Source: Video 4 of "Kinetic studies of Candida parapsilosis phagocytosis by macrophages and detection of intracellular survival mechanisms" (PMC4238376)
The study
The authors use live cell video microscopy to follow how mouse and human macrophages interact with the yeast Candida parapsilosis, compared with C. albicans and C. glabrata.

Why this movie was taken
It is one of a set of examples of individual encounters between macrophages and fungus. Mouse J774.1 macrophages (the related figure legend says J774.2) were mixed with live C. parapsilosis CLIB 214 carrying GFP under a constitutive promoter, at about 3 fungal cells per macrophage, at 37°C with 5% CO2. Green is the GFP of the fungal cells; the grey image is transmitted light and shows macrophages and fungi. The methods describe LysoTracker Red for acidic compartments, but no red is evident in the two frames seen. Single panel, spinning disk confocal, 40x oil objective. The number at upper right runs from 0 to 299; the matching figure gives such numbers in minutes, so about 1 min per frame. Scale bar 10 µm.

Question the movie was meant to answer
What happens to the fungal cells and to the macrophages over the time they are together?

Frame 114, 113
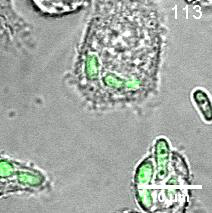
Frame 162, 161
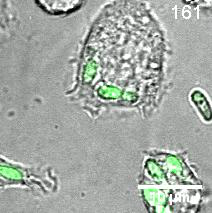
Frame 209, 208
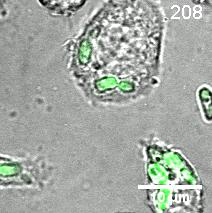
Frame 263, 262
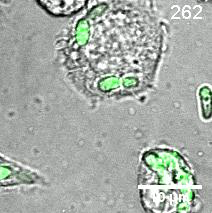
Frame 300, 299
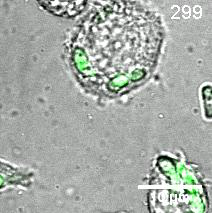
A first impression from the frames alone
First intracellular bud stalls at about 3 µm and stays attached for almost three hours. The bud starts at clock 72-74, reaches about 3 µm by 127, and then hardly changes up to 299. It keeps its GFP and a sharp neck. The original pair in the same host parted by clock 70, and its sibling's later daughter grew to nearly 4 µm and separated at 271-275. Host-wide sterilisation or a general failure to separate therefore does not explain the stall. Possible causes are a per-phagosome arrest, failed septum breakdown, or a phagosome membrane that holds the pair together. It could be fungistasis without killing in one phagosome next to permissive growth in another.

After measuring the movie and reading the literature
Engulfed yeast's first bud stays attached after growth
In one macrophage, one of two engulfed yeasts grew a bud that slowly reached about normal daughter size and was still joined to it when the film ended, while the other yeast released its daughter and appeared to start another bud.

The cause cannot be tested here: septum, nucleus, phagosome membrane, pH, depth and regrowth are all unmeasured in this single-plane green movie. What is seen is 1 of 2 captured yeasts, in 1 host, in 1 movie.

Two joined yeasts are taken up around frames 60-66 and part by about 73. The lower one shows a nub at 73-76 and has a necked daughter by 116-128. That daughter is joined to it in every in-focus frame sampled to 300, and keeps its GFP. This much is confirmed.

The three-hour stall is only partly confirmed. In its favour, pair length is nearly constant from frame 103 (5.9-6.1, later 6.1-6.3 µm) and daughter length rises just 9%. Against it, daughter area rises from 4.0 to about 5.05 µm², flattening only after frame 200; a defocus dip at 130-165 steepens the early slope. Flatness in both measures covers about 65-100 min. The mother's area may still creep up after 200 (interval 0.015-0.516 µm²/h), so full arrest is not shown.

The sibling's daughter measured 5.2 µm² around its release at about frame 270-276; it was longer (3.3 against 2.9 µm) but similar in area. The lower bud therefore seems to have reached daughter size and then failed to part. The sibling took about 147 min from first hint to release and seems to bud again at 291-300; the lower pair was unreleased at 225 min with no visible new bud. This agrees with the reader that host-wide killing is not the cause.

Nothing shows that the phagosome is responsible. Two yeasts outside hosts also pause: 1 free yeast in this movie, unbudded from about 105 to 300, and 1 bud in Video 2 that looks unchanged from frame 12 to 60 before uptake (a check pictures; automatic sizes unreliable). Long attachment appears in 2 of 5 other movies opened (Videos 2 and 7) and in a three-cell cluster in this one. The unequal fate of two yeasts in one host was seen in none of the five. Slow individuals, attached growth, light stress and an already-septated pair held together all remain possible.

Figure 9C shows the pair joined at 285 min beside the parted sibling, without comment; the text read reports only budding. The nearest other paper opened, PMC5964189, shows macrophages holding C. glabrata division. What is left as new is one timed C. parapsilosis example, of low interest.

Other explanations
1. Per-phagosome fungistasis (about 15%). For: unequal fate in 1 host. Against: pauses also occur in 2 yeasts outside hosts (1 in Video 4, 1 in Video 2); no pH or membrane signal, and no proof of separate compartments. Untested.
2. Light or medium stress arresting scattered yeasts (about 12%). For: the same 2 non-growing yeasts outside hosts. Against: yeasts in the lower-right macrophage go on to fill it. No unilluminated control; can act together with the best explanation.
3. Already separated, held together by a tight phagosome or crowding (about 10%). For: a pale gap at the neck in some frames (260, 264). Against: the cells keep one axis and a steady centre distance (3.07-3.14 µm after 200). Neck ratio 0.6-0.7 cannot tell a septum from open cytoplasm.
4. Tilt, growth along the optical axis, or a hidden new bud (about 3%). Recurring in-focus outlines argue against large tilt; a hidden bud cannot be excluded in one plane.

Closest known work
Nearest opened besides the source: PMC5964189 (opened by keyword). C. glabrata in primary macrophages stays undivided up to 16-18 h by dye dilution, relieved by a Syk inhibitor. Same: macrophages hold yeast division. Differs: species, population assay, no mother-daughter attachment.
PMC4238376 (opened): same movie and budding; no comment found on growth stop or attachment.
PMC9981703 (abstract opening only): macrophage uptake makes C. glabrata drug tolerant, linked to non-proliferation and oxidative stress.
PMC9241547 (abstract opening only): C. parapsilosis pseudohyphae depend on nutrients and temperature; no macrophages in the part seen.
PMC7718758, the G3 paper on photomorbidity (abstract opening only): excitation light disturbs yeast growth with cumulative dose.
Left as new: only a single C. parapsilosis example, timed, of two yeasts in one host where one pair stays joined at daughter size.

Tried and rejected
A first profile along the pair axis misplaced the neck before about frame 180; watershed segmentation with quality gates replaced it. Watershed still sometimes swaps mother and daughter or misses the dim bud (a check pictures). The profile's end-to-end length does not depend on the neck, and it favours the first reader's flatness; it is kept as evidence against my reading. Sibling tracking before about frame 210 was too sparse for a growth curve. Neck brightness fell to 0 at the sibling's separation (positive control) but cannot show a septum in the lower pair. Automatic bud size in Video 2 was unreliable (0.1-1.8 µm² jumps), so that case rests on pictures. Eight literature searches gave no paper on mother-daughter attachment in phagocytosed C. parapsilosis; this is only an absence in abstracts.

